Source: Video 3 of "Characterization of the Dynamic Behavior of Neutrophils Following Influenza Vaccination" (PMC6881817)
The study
The authors inject UV-inactivated influenza virus (strain A/PR/8/34, "UV-PR8") into the mouse footpad as a vaccine, then use intravital two-photon microscopy and other methods to study neutrophils in the draining popliteal lymph node.

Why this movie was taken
It is part of the work on contacts between neutrophils and the vaccine virus. It is a 4D intravital two-photon recording in the lymph node of a living LysM-GFP mouse, shown as a single panel. Green: LysM-GFP cells, which the authors treat as neutrophils. Red: UV-PR8 labelled with a lipophilic dye (the caption says DiO, the main text DiD). Blue: second-harmonic signal from collagen. Where lines appear, they are tracks of neutrophils and of viral aggregates. The printed clock runs from 0:00:00 to 9:42:00, apparently h:mm:ss; the time after vaccination at which filming began is not stated. Scale bar 40 µm.

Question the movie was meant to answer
How do neutrophils and the labelled viral material behave relative to each other in the lymph node over time?

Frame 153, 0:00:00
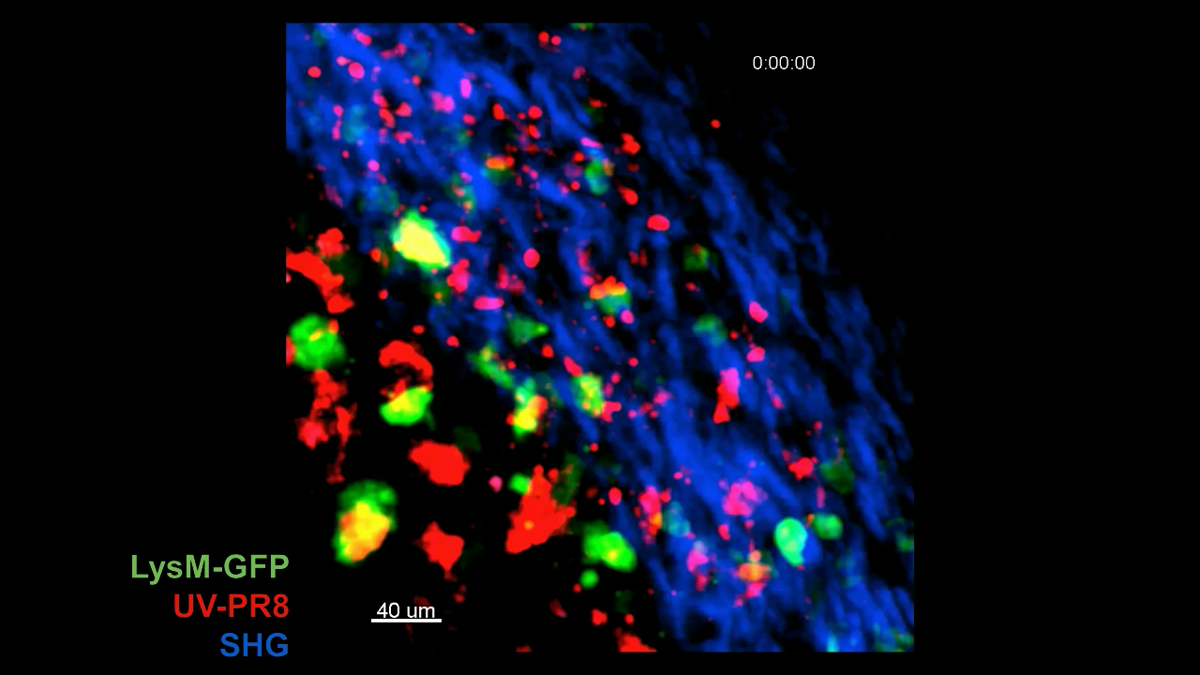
This is the edge of a mouse popliteal lymph node that drains the vaccinated footpad. Collagen, seen by its second-harmonic signal, marks the capsule. The band looks well over 100 µm wide, probably because a curved, obliquely viewed capsule is projected into one plane, so cells and virus over it may lie in the sinus beneath rather than inside it. Neutrophils placed in lymph lodge mainly in the subcapsular and medullary sinuses of this node (PMC8231499), and in another vaccination model they arrive by 4 hours (PMC6262026). The recording asks whether they contact, take up or carry vaccine material.

The node has already captured UV-PR8 when the clock starts. Small dye-labelled spots are scattered along the capsule, while masses tens of micrometres across lie deeper. Single virions are only about 100 nm, so these masses must be aggregates or, probably, macrophages loaded with virus or its dye. LysM-GFP cells already sit among them: one caps a curved deposit, and another is filled with viral signal over about half its area. That fits uptake or close contact, though overlap in depth could mimic either. Some GFP bodies span 30–45 µm, too large for one rounded neutrophil, so they may be clusters or other LysM-expressing cells; monocytes in these mice also carry GFP (PMC6262026).

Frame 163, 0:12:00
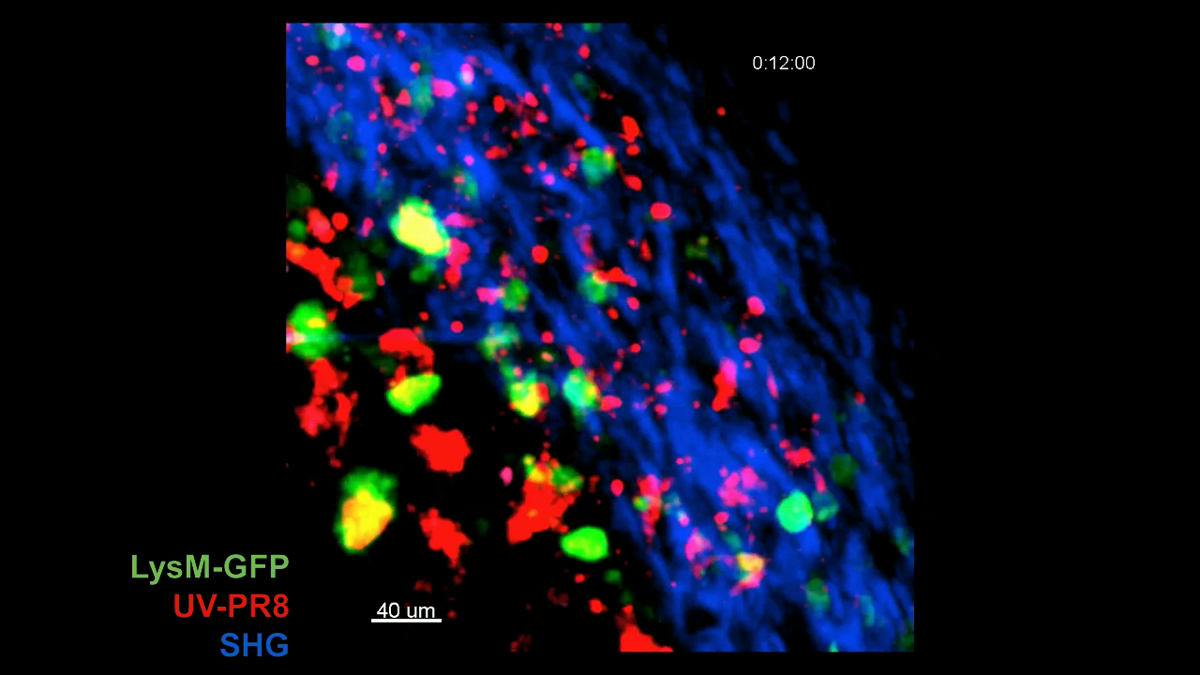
The LysM-GFP cells are already behaving in two ways, while the large viral deposits stay put. Discounting a shared tissue drift of several micrometres, the deep UV-PR8 masses keep their positions and rough outlines for 12 minutes. This fits material held by sessile cells, probably resident macrophages, rather than freely floating aggregates.

Smaller GFP cells move around these anchored deposits. One beside the large angular mass rounds up, then elongates and shifts roughly 15 µm, as expected of an actin-driven, crawling neutrophil. Dimmer GFP cells change position along the same mass, and by 12 minutes GFP overlaps its upper end. That suggests neutrophils probing the deposit, but three-minute sampling makes individual identities uncertain and no viral fragment is clearly carried away.

The cell capping the curved deposit extends a pointed edge at 9 minutes yet stays attached, so it is active but retained. The largest virus-overlapping GFP bodies barely move or change shape, strengthening the case for macrophages, although arrested neutrophil clusters remain possible.

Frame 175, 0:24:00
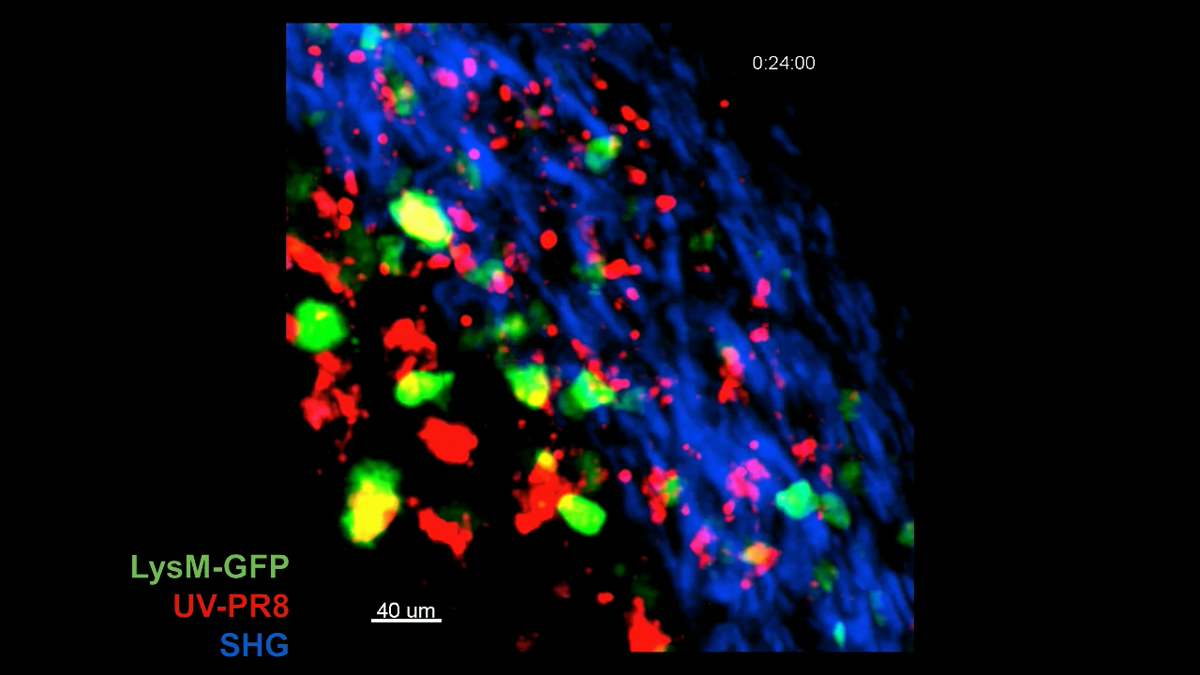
A LysM-GFP cell now makes new contact with an anchored viral deposit, while other cells keep sampling material they already touch. The bright cell beside the large angular UV-PR8 mass rounds up and edges closer. By 24 minutes it elongates toward the mass, its tip overlapping the viral signal. Its net approach of roughly 10–15 µm in 12 minutes is slow for a freely migrating neutrophil, so local probing or adhesion seems more likely than passing traffic.

Dimmer GFP signal slides along the same mass and is separate from it by the end, suggesting brief contact, whereas a compact spot of overlap at the mass's upper tip persists.

The cell on the curved deposit pushes out a lateral protrusion without leaving, so it is probably held by adhesion while its actin cortex stays active. Cells at the inner capsule edge also reshape while keeping their viral overlap. The large deposits remain in place, and neither uptake nor removal of a fragment is clearly resolved.

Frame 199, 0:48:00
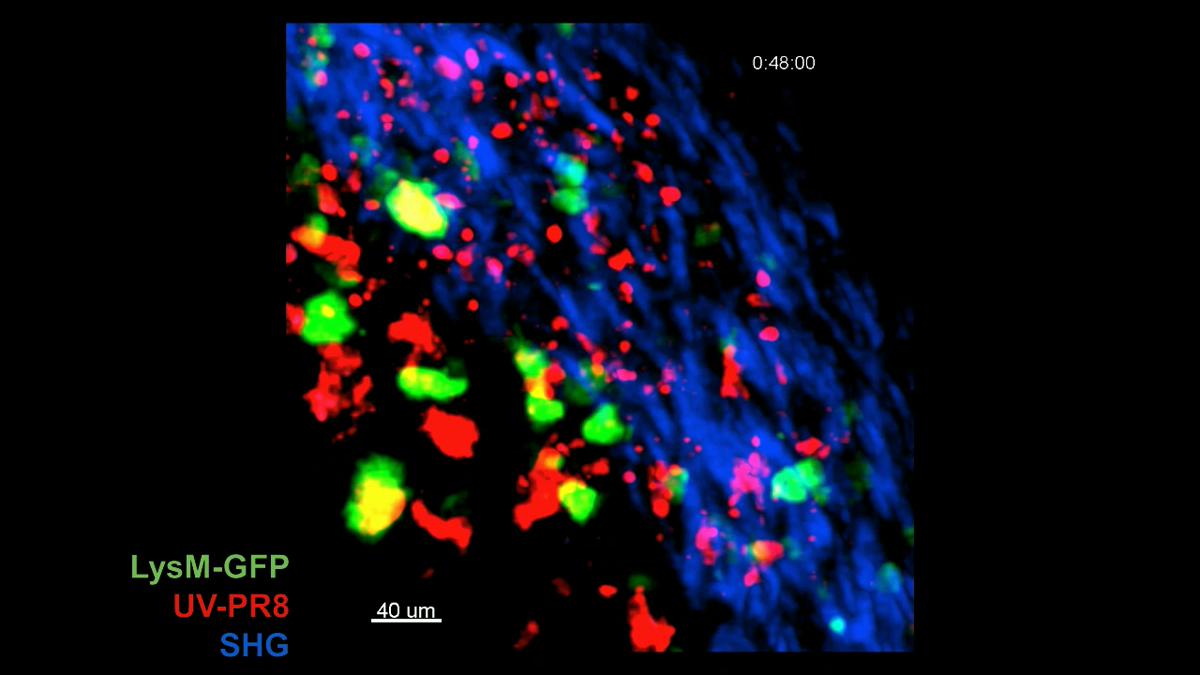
LysM-GFP cells are now gathering around one viral deposit at the inner capsule edge, while others hold the contacts they already had. The compact GFP body there stretches toward a dim neighbour, which disappears as a separate spot by 36 minutes. By 48 minutes GFP lobes flank viral signal in a chain about 45 µm long. That is too long for a typical single neutrophil, so a second cell has probably joined, though one greatly stretched cell is possible. Such gathering resembles the neutrophil clustering seen in other inflamed tissues, but no attractant signal is visible here.

The adjacent GFP cell elongates, then crawls roughly 30 µm deeper, mostly after 39 minutes and then at close to 3 µm/min, so not every visitor is retained. In contrast, the cell on the angular mass stays for the full 24 minutes, briefly extending away before rounding back onto it, and the cell on the curved deposit extends and retracts without detaching. The large virus-overlapping bodies and deep deposits still stay put, and no clear transport of virus is resolved.

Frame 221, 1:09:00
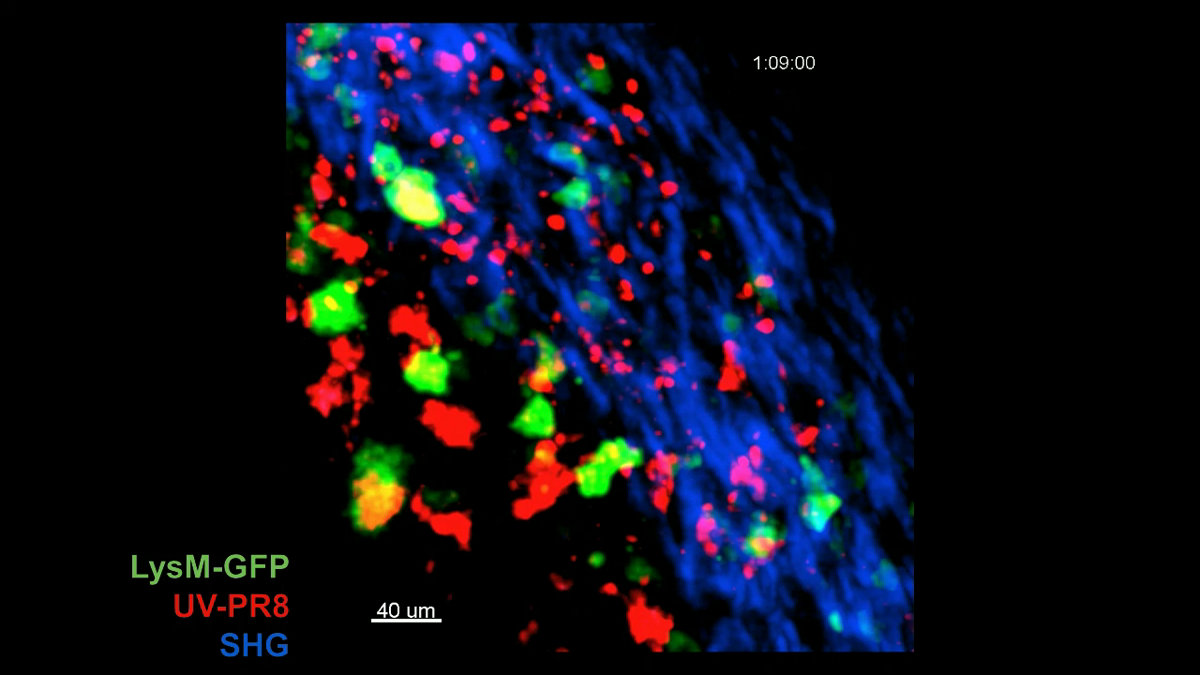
The gathering at the inner capsule edge now breaks up, showing that neutrophils can visit a viral deposit and leave while it stays behind. The lower GFP lobe narrows its link to the chain, then separates by 1:06 as a discrete cell and moves toward the angular mass. Dim GFP also pulls away along the capsule from the upper end. This supports the earlier view that the chain held more than one cell, and neither departing cell visibly carries off a large fragment.

Meanwhile, the neighbour that had crawled deeper meets the cell beside the angular mass, mostly after 1:00, forming a pair about 45 µm long. That cell has lost most of its viral overlap but still abuts the mass. The cell on the curved deposit shortens and rounds up without detaching.

Another GFP cell comes to lie against the large virus-overlapping body near the capsule. In the deep body, GFP weakens relative to virus; a GFP cell may be shifting in depth, or its signal fading.

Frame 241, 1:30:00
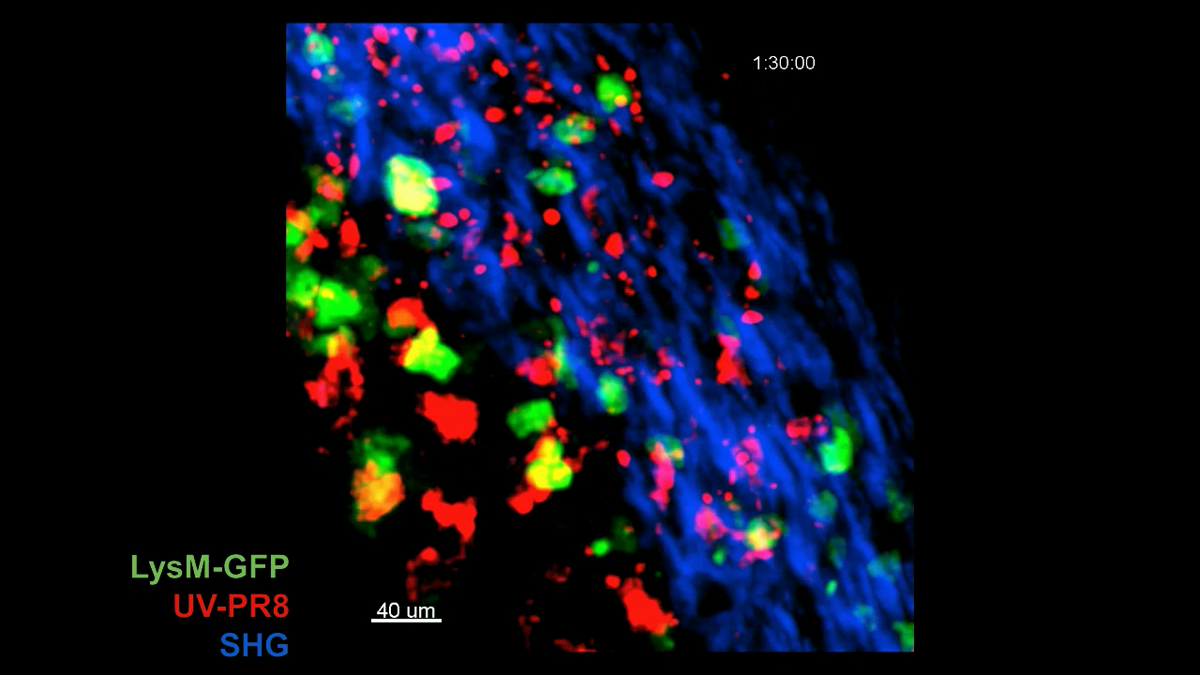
The two neighbours beside the angular mass now part ways, one engaging the virus and the other leaving, so contact between neutrophils does not fix what either does next. By 1:18 the link between them has broken. One cell moves onto the mass and from 1:21 overlaps it broadly, reversing its earlier loss of overlap. The other elongates and crawls roughly 35 µm along the inner capsule edge by 1:30, about 3 µm/min, with no large fragment in tow. The cell that left the earlier chain stretches, then settles near the mass's upper tip.

The cell on the curved deposit also gains viral overlap. Bright multichannel streaks cross it at 1:15–1:21, but the overlap is still there at 1:24–1:30, so the streaks do not explain it, although laser stress to this cell is possible. Both cells could be engulfing virus or dye-laden debris, but lying over it in depth would look the same.

At the deep margin, more GFP signal gathers around viral deposits, and one elongated deposit there breaks into separate pieces. Not every deposit is therefore as stable as I suggested; neutrophils may be remodelling this one, though movement of its host cell or a depth shift could explain it.

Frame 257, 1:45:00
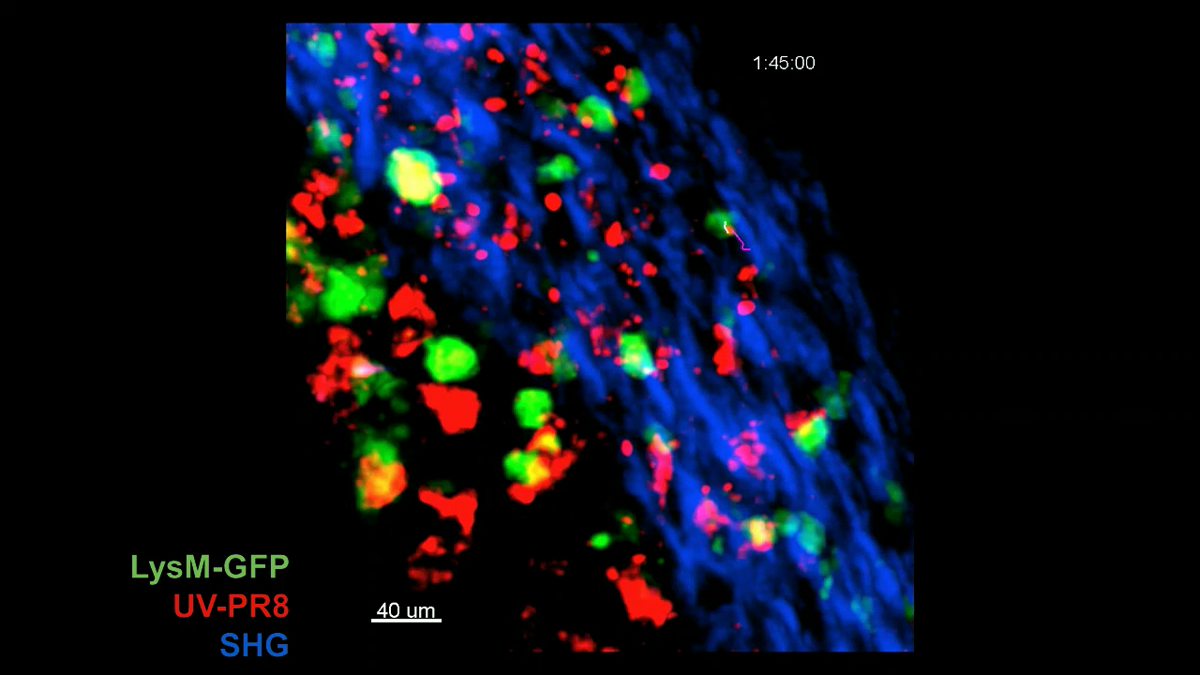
A long-held contact now ends: the cell on the curved deposit peels away and leaves most of the virus behind. Its overlap shrinks by 1:36 and is gone by 1:42, exposing a ring-like remnant beside a rounded, almost purely GFP-positive cell. This weakens my suggestion that it was engulfing the deposit; adhesion or overlap in depth fits better. At about 30 µm across, it may not be a single neutrophil.

Other contacts are being made. In the outer capsule, a GFP cell that sits near a viral deposit at 1:30 is joined by a small viral speck, which closes about 10 µm and touches the cell's rear by 1:39–1:42. This is the pair the tracks now follow; the cell has probably picked up a fragment, although the moment of capture is not resolved. The cell that left the angular mass at 1:18 makes its next stop, shifting roughly 20 µm onto a viral deposit in the capsule, mostly between 1:39 and 1:42. The cell on the angular mass spreads along it, then bulges off one side while keeping partial overlap.

At 1:42 a spot bright in all channels appears at a deep deposit and persists; if it is laser damage, later gathering there could be an injury response rather than a response to virus.

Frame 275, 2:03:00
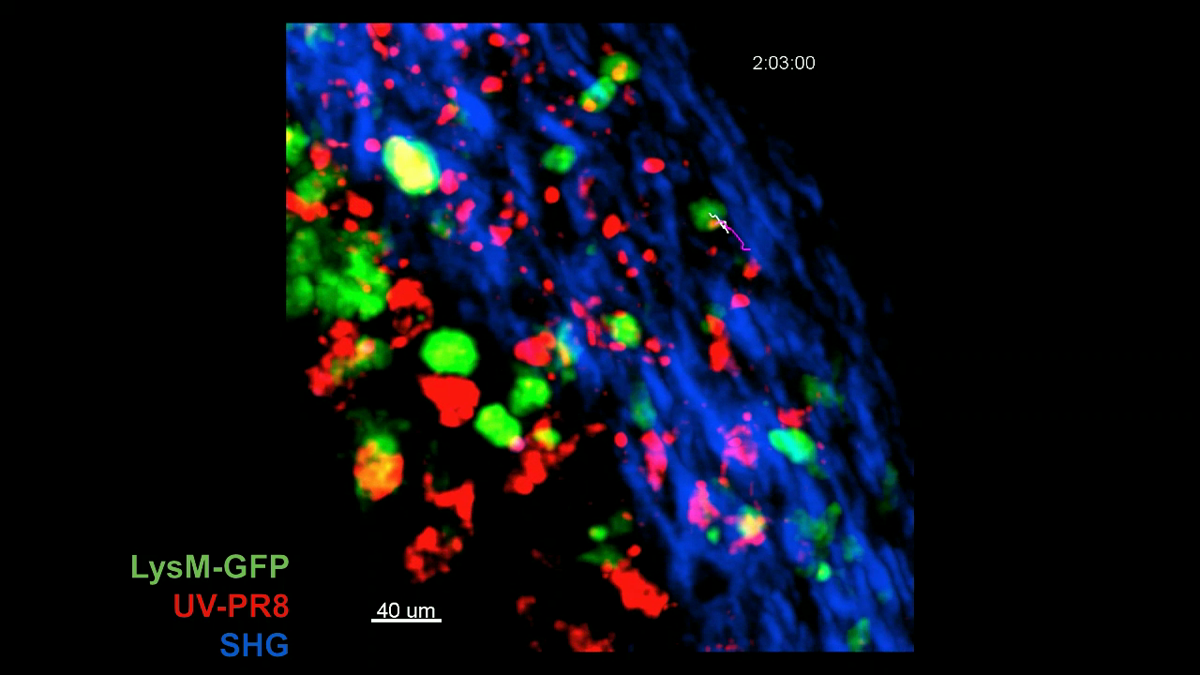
LysM-GFP cells are now massing at the deep margin, where a bright body with dim lobes grows into a multilobed patch more than 50 µm wide, too large for one neutrophil. This is probably a growing cluster resembling neutrophil swarming, although cells shifting into the imaged depth could contribute. The multichannel spot I suspected of being laser damage fades about 50 µm away and is not at the cluster's centre, so injury is a weaker but still possible trigger.

On the angular mass, the cell withdraws by 1:51, reaches back across the virus at 1:54 and 2:00, then leaves by about 15–20 µm. A small pale spot sits at its rear edge, possibly a viral fragment, but most of the deposit stays behind. The cell freed from the curved deposit briefly extends toward the remnant, then rounds up without regaining overlap.

In the capsule, the tracked cell and its viral spot stay together. This fits carriage, but shared tissue drift accounts for part of their small displacement.

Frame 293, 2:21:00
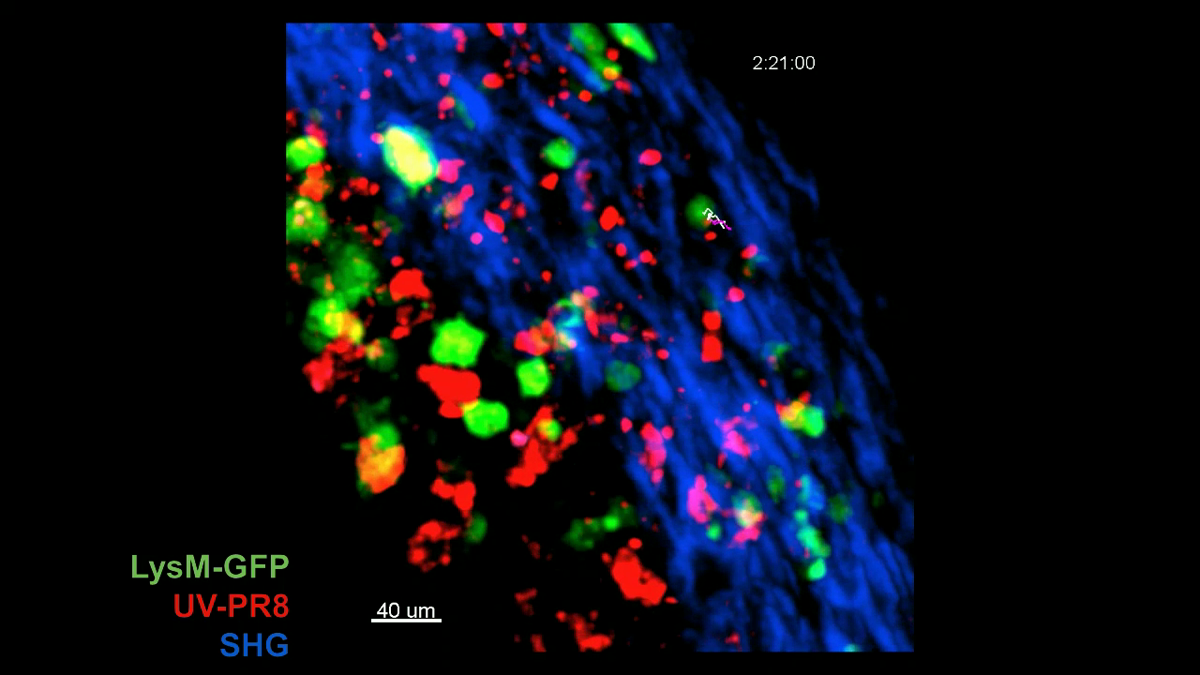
The cluster at the deep margin loosens instead of growing. Between 2:03 and 2:09 its compact patch spreads; one lobe briefly touches the ring-like remnant at 2:06, then withdraws. By 2:12 the brightest GFP signal lies against a lower viral deposit, where overlap persists, while the cluster's centre dims. Its members are probably redistributing among deposits, though some may be shifting in depth. This argues against a steadily growing swarm.

The cell that left the angular mass in the last interval crawls about 8 µm to a neighbouring compact deposit, touching it by 2:15. The pale spot at its rear stays behind, so I no longer think it was carried cargo. The large cell freed from the curved deposit puts out pointed protrusions but does not return.

In the capsule, the cell that had come from the angular mass at 1:18 moves on again, crossing roughly 20 µm between 2:03 and 2:12 to join virus at the inner edge. One cell thus visits several deposits in under an hour. Another moves onto an adjacent deposit by 2:09. The tracked pair stays together but barely advances, so its carriage remains unproven.

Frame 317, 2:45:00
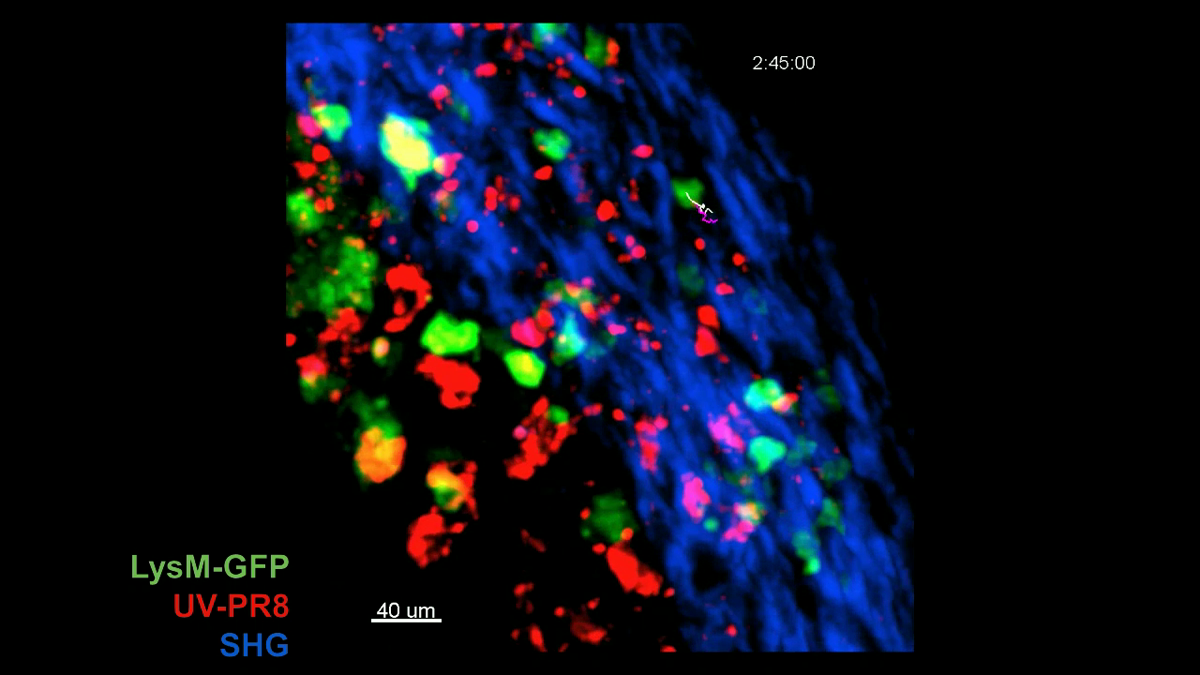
LysM-GFP cells keep exchanging places on the virus, and one contact forms within minutes of another ending. The cell on the compact deposit presses onto it at 2:24, stretches away by 2:33 and reaches the angular mass again at 2:36. It is gone by 2:42, having probably crawled out of the imaged depth; both deposits remain. Meanwhile, a dim GFP cell moves onto a deeper deposit and overlaps its upper part by 2:45. In the capsule, a cell passes over a viral spot and emerges on its opposite side.

The deep cluster loses its overlap with the lower deposit by 2:30, regroups beside it, then spreads into a dim patch about 50 µm wide. This corrects my reading of the overlap as persistent. A multichannel flash at 2:24 crosses this site and brightens the pale spot already present since 1:42. The spot lies within a dim GFP cell that survives the flash, and no other GFP cells converge on it, so a local injury response is not evident.

The tracked cell pulls several micrometres ahead of its viral partner after 2:36, weakening the case for carriage.

